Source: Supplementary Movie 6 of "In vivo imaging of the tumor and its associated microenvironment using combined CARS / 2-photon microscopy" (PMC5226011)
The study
The authors combine CARS (a label-free method giving contrast from chemical bonds), two-photon fluorescence and second harmonic generation (SHG) to image mouse tumours and their surroundings, in excised tissue and in live animals.

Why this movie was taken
It belongs to a set filmed in live mice through dorsal skinfold windows over squamous cell carcinoma (SCC) tumours, to study blood flow without a vascular dye. Green is GFP in the SCC cancer cells. Red is CARS at 2,930 cm-1 (CH3 stretch, protein-rich), which shows unlabelled cells, including red blood cells. The related figure shows SHG (collagen) in cyan; it is not obvious here. Single panel; 50 frames; the printed clock runs from 0 to about 82 s (about 1.7 s per frame if evenly spaced). Scale bar 20 µm. Breathing and other mouse movement can cause flickering across parts of the image.

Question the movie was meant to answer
What can be seen of unlabelled blood cells in the tumour vessels over time, and how, if at all, do they move in different parts of the field?

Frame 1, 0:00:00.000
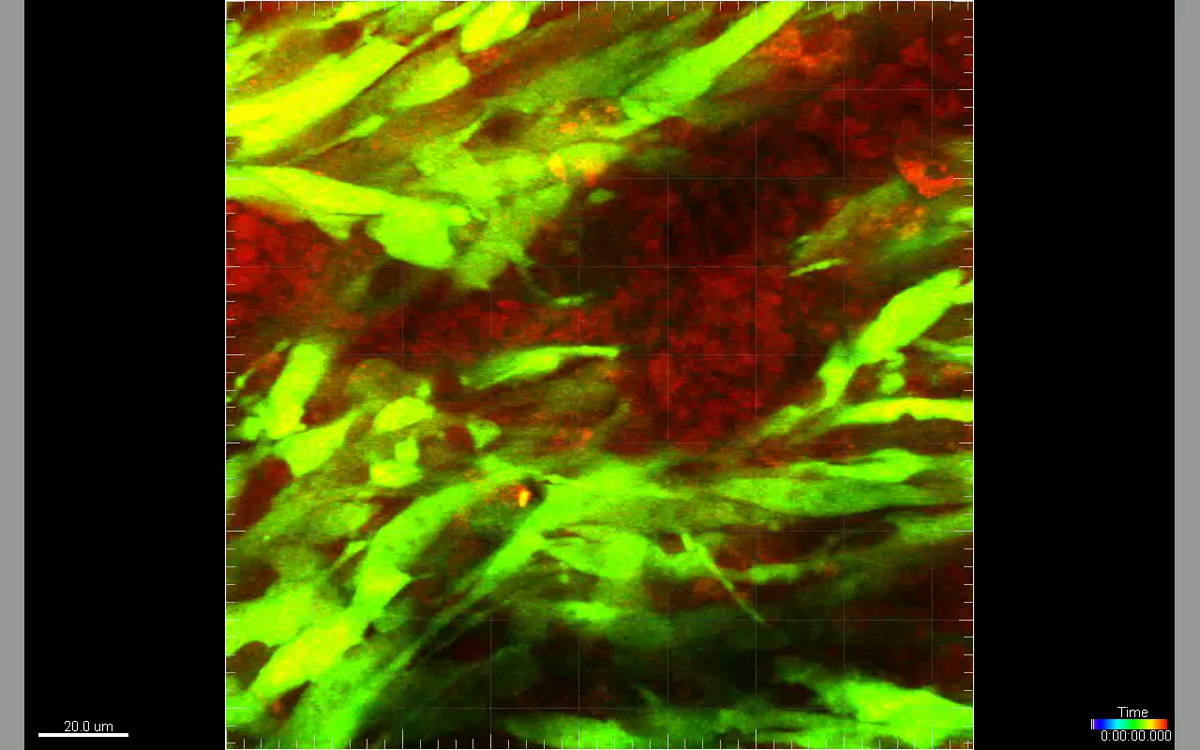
Squamous carcinoma cells surround what is probably a wide, branching tumour vessel filled with blood. The GFP-labelled cancer cells are long and spindle-shaped and lie in roughly parallel bundles, bordering a GFP-free space some 40-50 µm across at its widest, with one arm running toward the left edge and another toward the upper right. CARS at the CH3 stretch detects protein, so haemoglobin-packed red cells need no dye, and the space is filled with closely set bodies a few micrometres across, the size expected of mouse erythrocytes. Granular, CARS-bright cells along its margins are GFP-negative or only weakly positive, and may be stromal or immune cells.

Normally, pressure differences drive red cells through vessels in orderly streams. Tumour vessels are often dilated, irregular and leaky, so flow can be slow, uneven or stalled. The movie tests whether flow differs between parts of this network.

In the centre, many cell outlines are resolved rather than smeared by the scan, which suggests that blood there is crowded and slow or static, though one frame cannot show motion. The dimmer upper part may hold fewer cells or lie partly out of focus. No vessel wall is labelled, so a pool of leaked blood remains possible.

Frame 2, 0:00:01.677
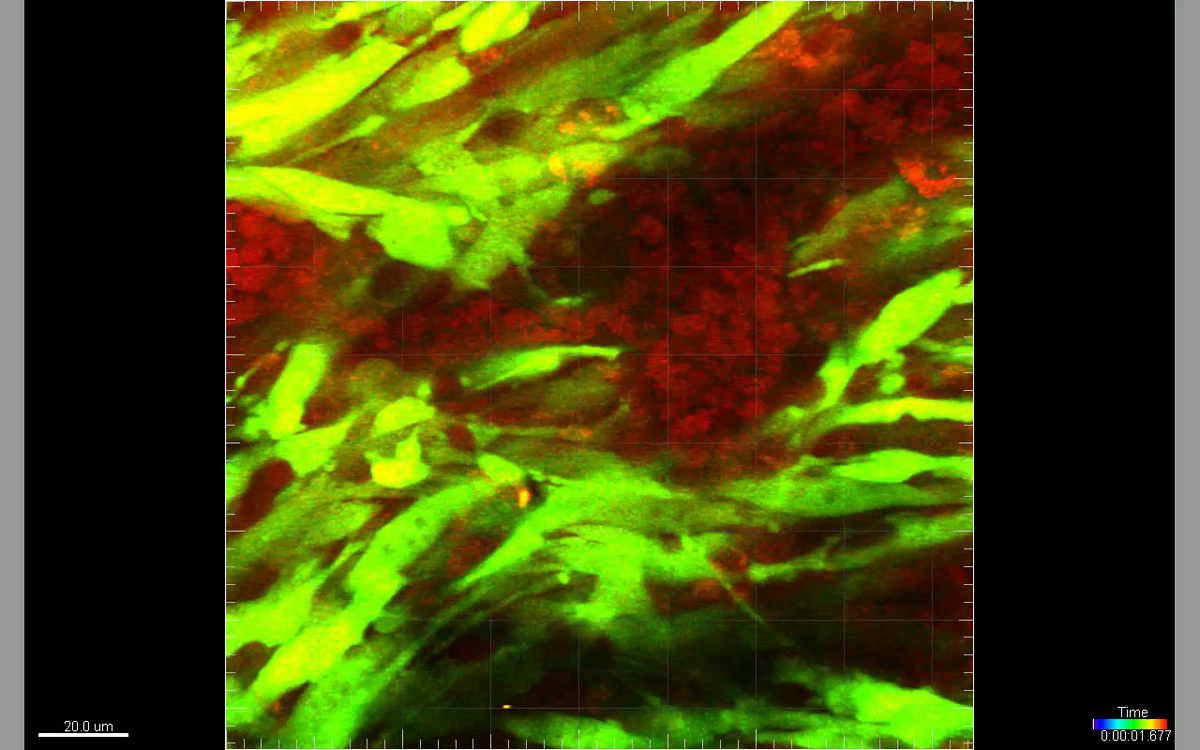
Red cells are flowing, slowly, through a lumen whose outline stays fixed. The packed mosaic in the wide centre shifts as a whole by about 3 µm, roughly half a cell, toward the upper-right branch, so it looks rearranged although many neighbours keep their places. That is about 2 µm/s. In the upper-right branch the cells move faster, about 4-5 µm/s outward, and the far-left blood creeps at about 1 µm/s toward the leftward arm. Nearby GFP-labelled cells and the ring-like, GFP-negative cell hold still, so this is blood movement and not tissue drift, and it argues against a clot or static pool. The rate is far below the 110-120 µm/s reported for normal muscle microvessels in mouse skinfold chambers [PMC5553939].

Below the space, separate carcinoma strips now appear merged and other cells come into view. Carcinoma cells cannot crawl or reshape that far in 1.7 s, and only one band across the tissue is affected, so a breath has probably moved it briefly through the focal plane while that band was being scanned.

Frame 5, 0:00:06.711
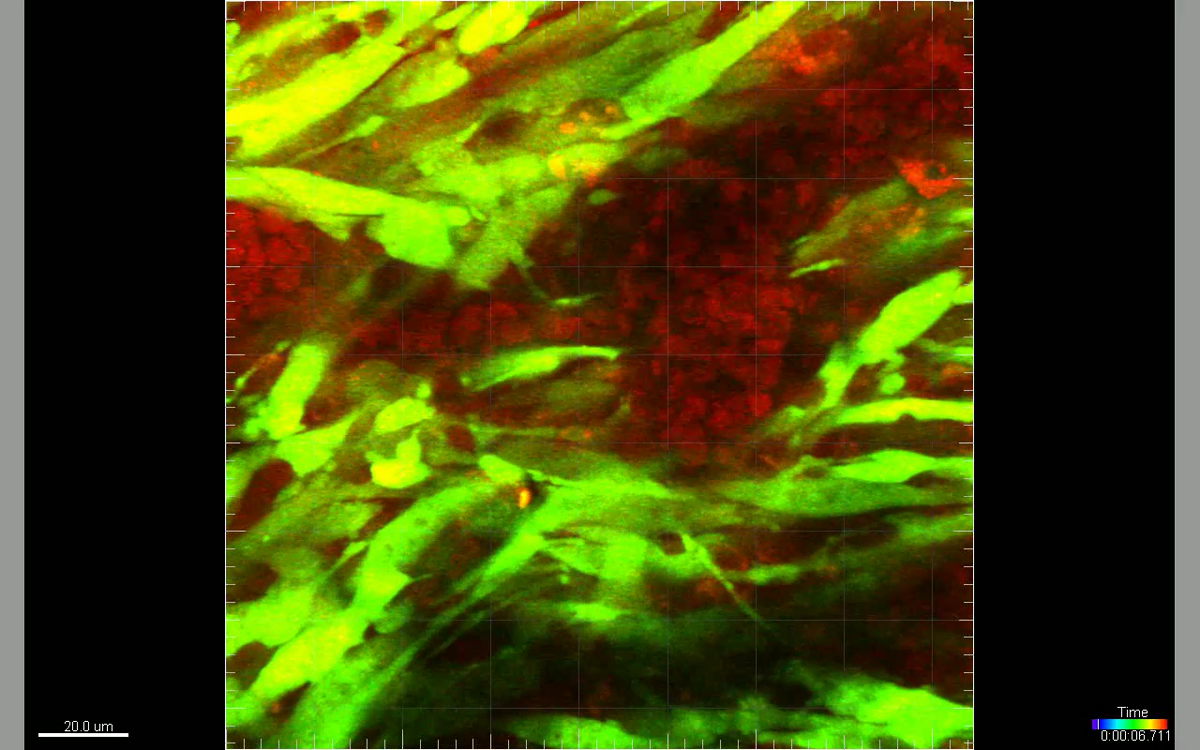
Red cells keep moving along the leftward arm toward the wide centre at about 2.3 µm/s. Rounded outlines about 5-7 µm across become clear beside the long carcinoma cell that borders this arm, and each lies about 4 µm farther along in the next image, so the cells are creeping at a steady rate and not coming to rest. In the wide centre the packed cells travel toward the upper-right branch at about 1.8 µm/s, and in that branch they leave at about 5 µm/s. The far-left blood, at about 1 µm/s, moves toward the arm. These directions suggest that the arm and the lower end of the centre both feed the upper-right branch.

The carcinoma cells below the space separate into distinct strips within one frame and then hold that arrangement. This reversal supports breathing-related displacement rather than migration. Almost all the tissue is at rest in the last images, so the movement there belongs to the blood.

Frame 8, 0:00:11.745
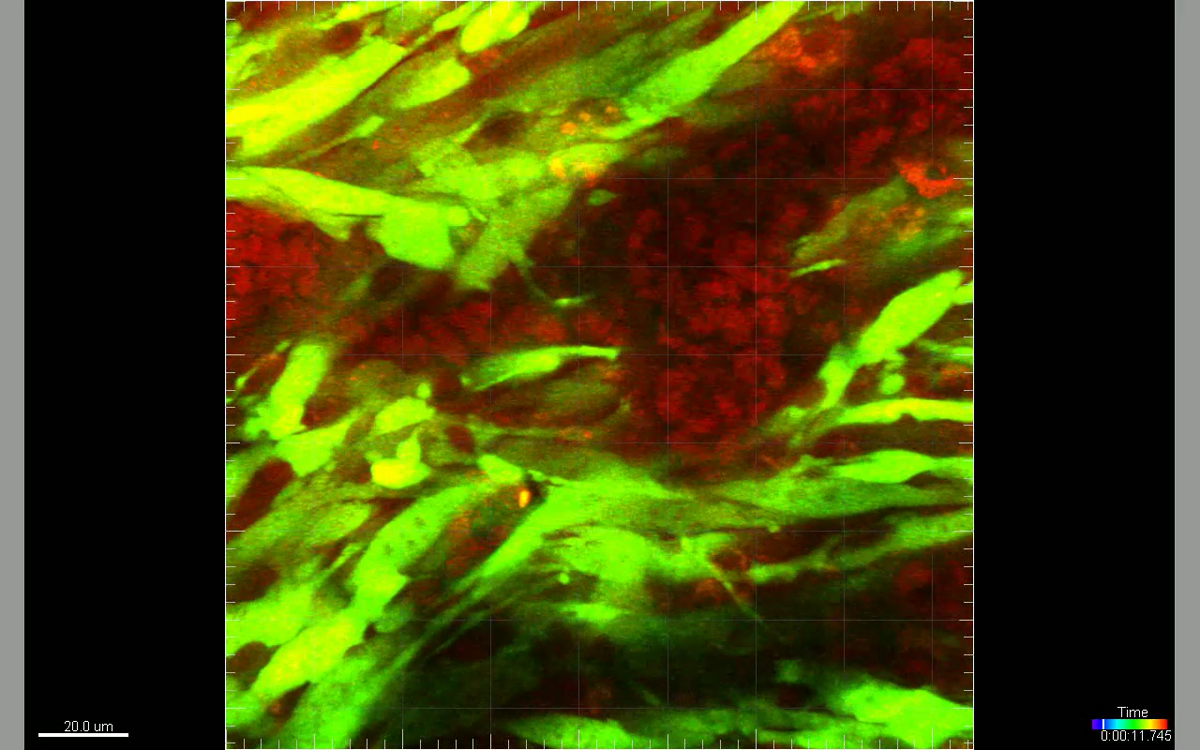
Red cells continue through the wide centre toward the upper-right branch, and late in this interval they speed up modestly, from about 1.9 to 2.4 µm/s. The mosaic moves forward as a sheet while its details change, as expected when crowded cells turn and slide past each other, and the carcinoma cells at its sides barely move. Cells in the upper-right branch leave at about 4-5 µm/s.

In the leftward arm the blood still advances at roughly 2 µm/s. Its outlines turn streaky just when the long carcinoma cell beside it also changes profile, so the blur there is probably tissue displacement and not a change in flow.

Each image now contains one band of displaced tissue, lying farther along the scan than in the image before: first the upper border, then the arm, then the granular CARS-bright material below the vessel. A brief displacement about every 2 s would do this, as expected of a breathing mouse. Loose clumps in the centre may be aggregates or simple crowding.

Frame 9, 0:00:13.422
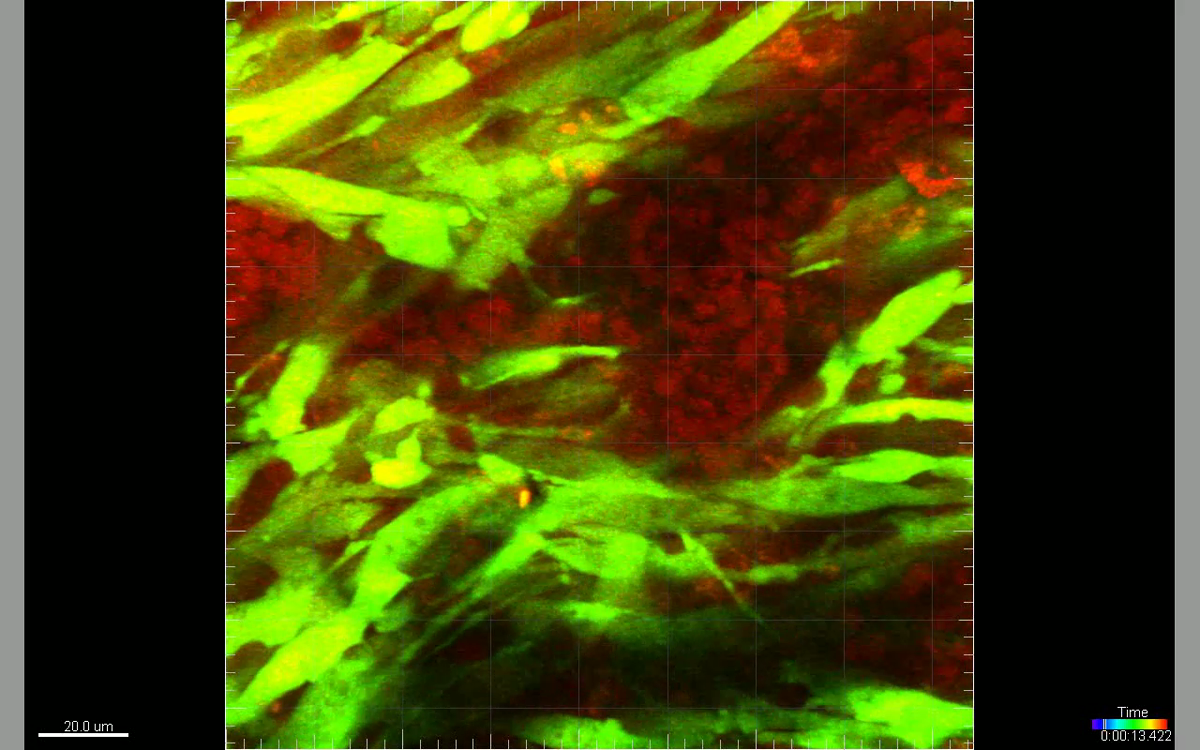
Red cells in the wide centre have moved on by about 4 µm toward the upper-right branch, at roughly 2.5 µm/s. Their small, rounded outlines are clearer than the ragged clumps of a frame ago, but much of the mosaic is the same cells carried forward rather than a new set, and the carcinoma cells lining the space hold their positions. In the upper-right branch the cells move about twice as fast, near 5 µm/s.

In the leftward arm, rounded red cells advance at about 2 µm/s beside the long carcinoma cell, which keeps its resting profile. The tissue at this level is not displaced in either image, so the clearer outlines cannot be put down to breathing here.

Deeper in the tumour, the granular CARS-bright material between carcinoma strips fades as that tissue returns to its resting plane. The displaced zone now lies still deeper, consistent with the next breath. Both changes are too fast for migration.

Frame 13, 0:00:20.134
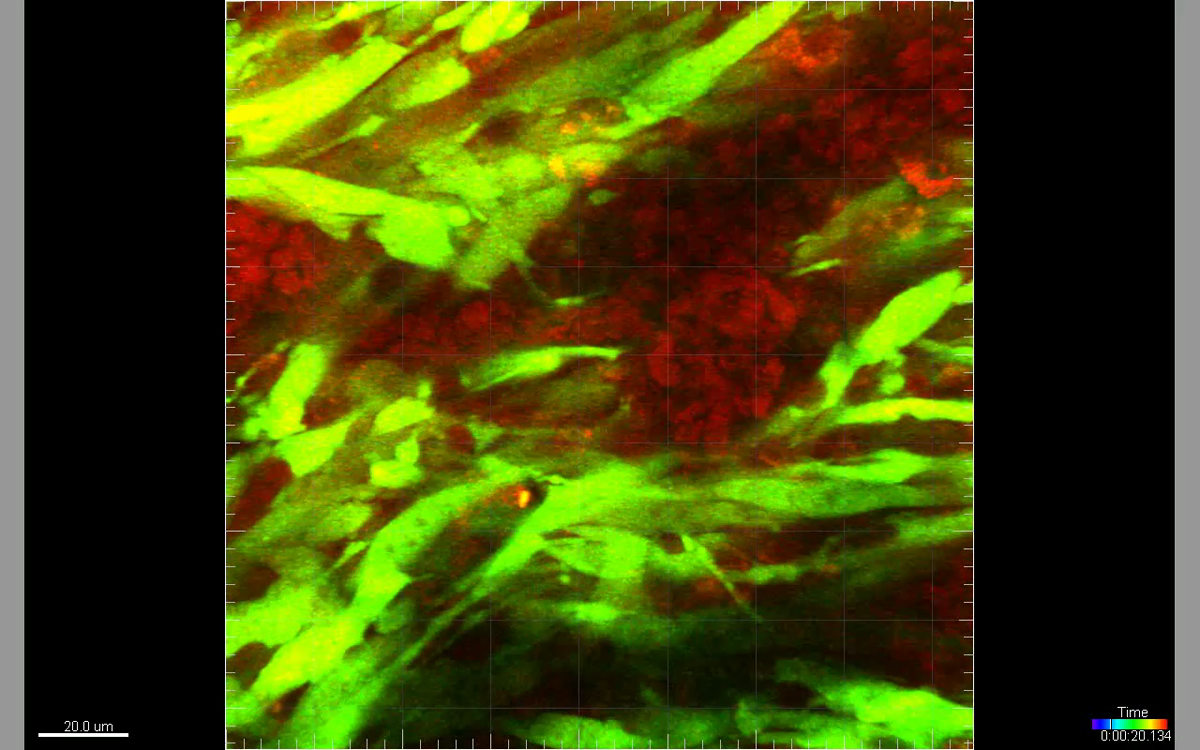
Red cells in the wide centre first advance at about 2.7 µm/s, then slow by about a quarter, to 2.0-2.1 µm/s, and gather into coarser CARS-bright patches separated by darker gaps. Two bright patches, one at each side of the centre, persist over the last few images and drift only a few micrometres per frame toward the upper-right branch, somewhat behind the core. Cells that stay together while travelling, at the margin and at a slower moment, would fit loose low-shear aggregation, though crowding could look the same.

The slowing is not shared. Blood leaving through the upper-right branch keeps moving at about 5 µm/s and does not slow, the leftward arm stays near 2.3 µm/s, and the far-left blood near 1.2 µm/s. A change in the supply from the lower end of the centre is one possible cause.

The clumping begins while the bordering carcinoma cells hold still, so displacement does not explain its onset. In the last image, carcinoma profiles just below the vessel change and granular material reappears between them, as another breath would produce.

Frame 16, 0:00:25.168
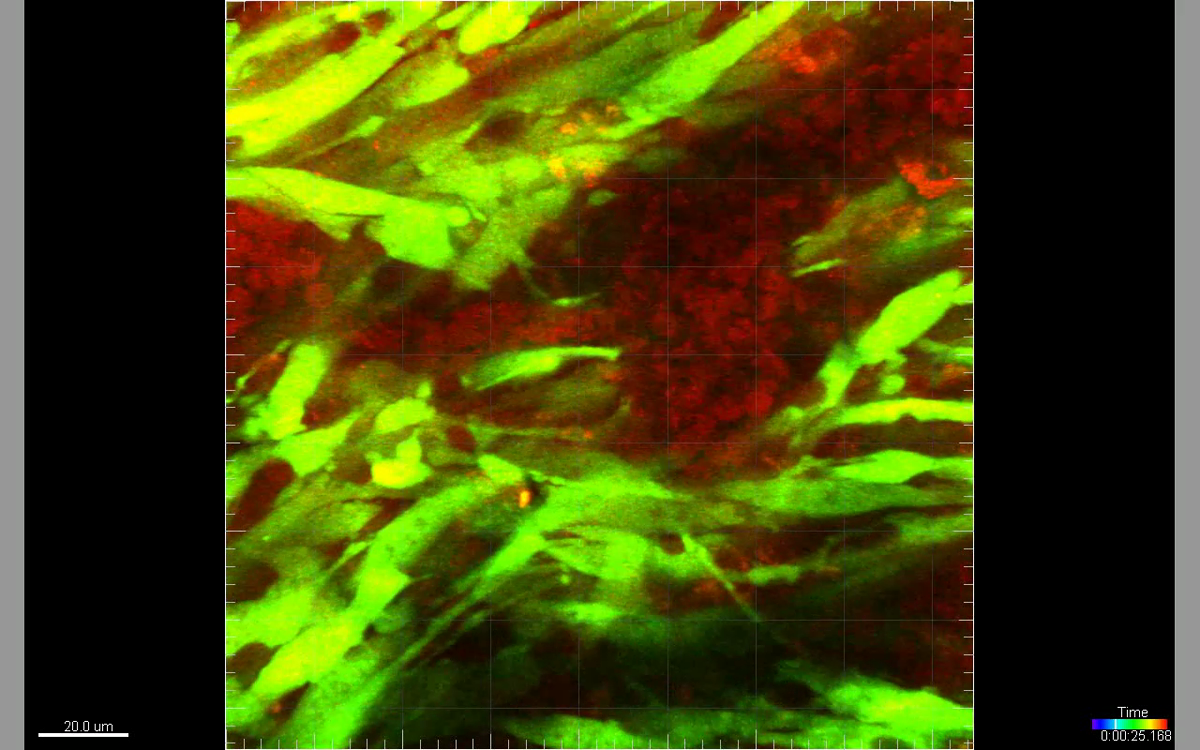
Red cells in the wide centre speed up again, from about 2.2 to 2.7 µm/s, and the coarse clumps break into a finer, more even mosaic as they are carried toward the upper-right branch. Cells in that branch also quicken, from about 5 to 6 µm/s. The far-left blood rises only slightly, and the leftward arm, near 2 µm/s, shows no clear rise, so its finer, slightly streaked texture does not by itself mean faster flow.

A larger supply through the lower end of the centre, passed on to the outlet branch, would fit this pattern better than a local blockage or an equal rise everywhere, but the pressures are not seen. Rising shear would also help to pull apart loose, reversible aggregates, which is one reading of the dispersing clumps.

Carcinoma cells deeper in the tumour briefly change profile and revert within a frame, as expected of breathing. The tissue beside the vessel holds still through the last images, so the quickening belongs to the blood.

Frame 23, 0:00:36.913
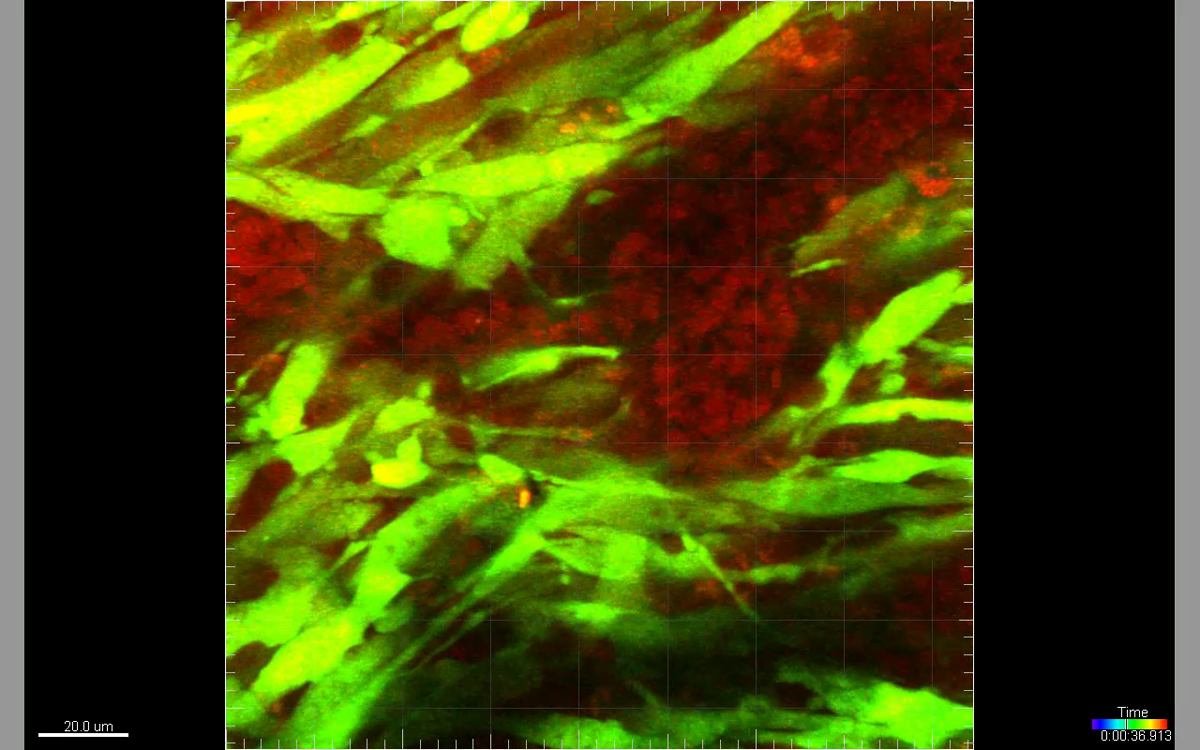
Red cells stream steadily through the wide centre at about 2.4 µm/s toward the upper-right branch. Speed is nearly the same across the middle of the column and falls toward its right side, to below 2 µm/s. Crowded blood often moves with such a blunt profile, because cells in the core travel together and most shear lies near the wall. The dark margin beyond the right side does not move with the blood, so it is more likely wall or stroma than flowing plasma; some narrow profiles beside it may be discs seen edge-on.

In the leftward arm, red cells move toward the column at about 2.7 µm/s and reach roughly 6 µm/s at its narrow end. Next to the column, cells turn toward the upper-right branch, so the arm probably empties into it. Changes between streaks and clumps in the arm are not accompanied by slowing.

In the last image, carcinoma cells along the upper-left border abruptly change profile and the granular cells there fade, while those below stay put. This suggests brief displacement of one band of tissue, not migration.

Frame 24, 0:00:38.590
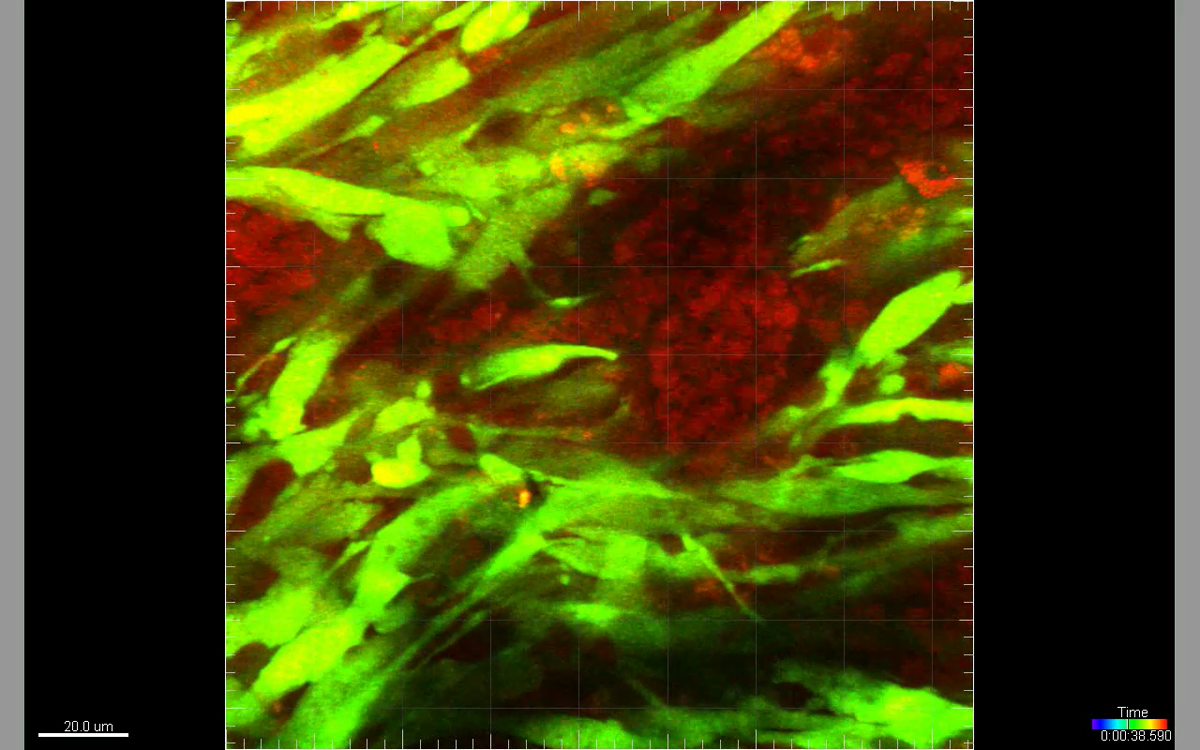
Red cells in the wide centre have moved forward by about 4 µm, at 2.1-2.3 µm/s, inside a column whose outline barely changes. A shift of more than half a cell makes the internal mosaic look new, and the narrow profiles on its right side give way to rounded, CARS-bright clumps. A clot or a stagnant pool of leaked blood would hold its pattern in place, so flow through a fixed lumen is the right reading. Cells in the upper-right branch move about 6 µm/s. 

Along the upper-left border, the merged carcinoma profile separates again and the granular cells return within one frame, which supports the displacement I suggested there. The displaced band now crosses the leftward arm and the middle of the column, where the long carcinoma cell also changes profile. The clumps in the arm therefore become less distinct at a level where the focal plane has shifted, and this says nothing about flow. The scattered rounded cells in the upper blood were seen while that level was displaced, so their loss need not be a fall in haematocrit.

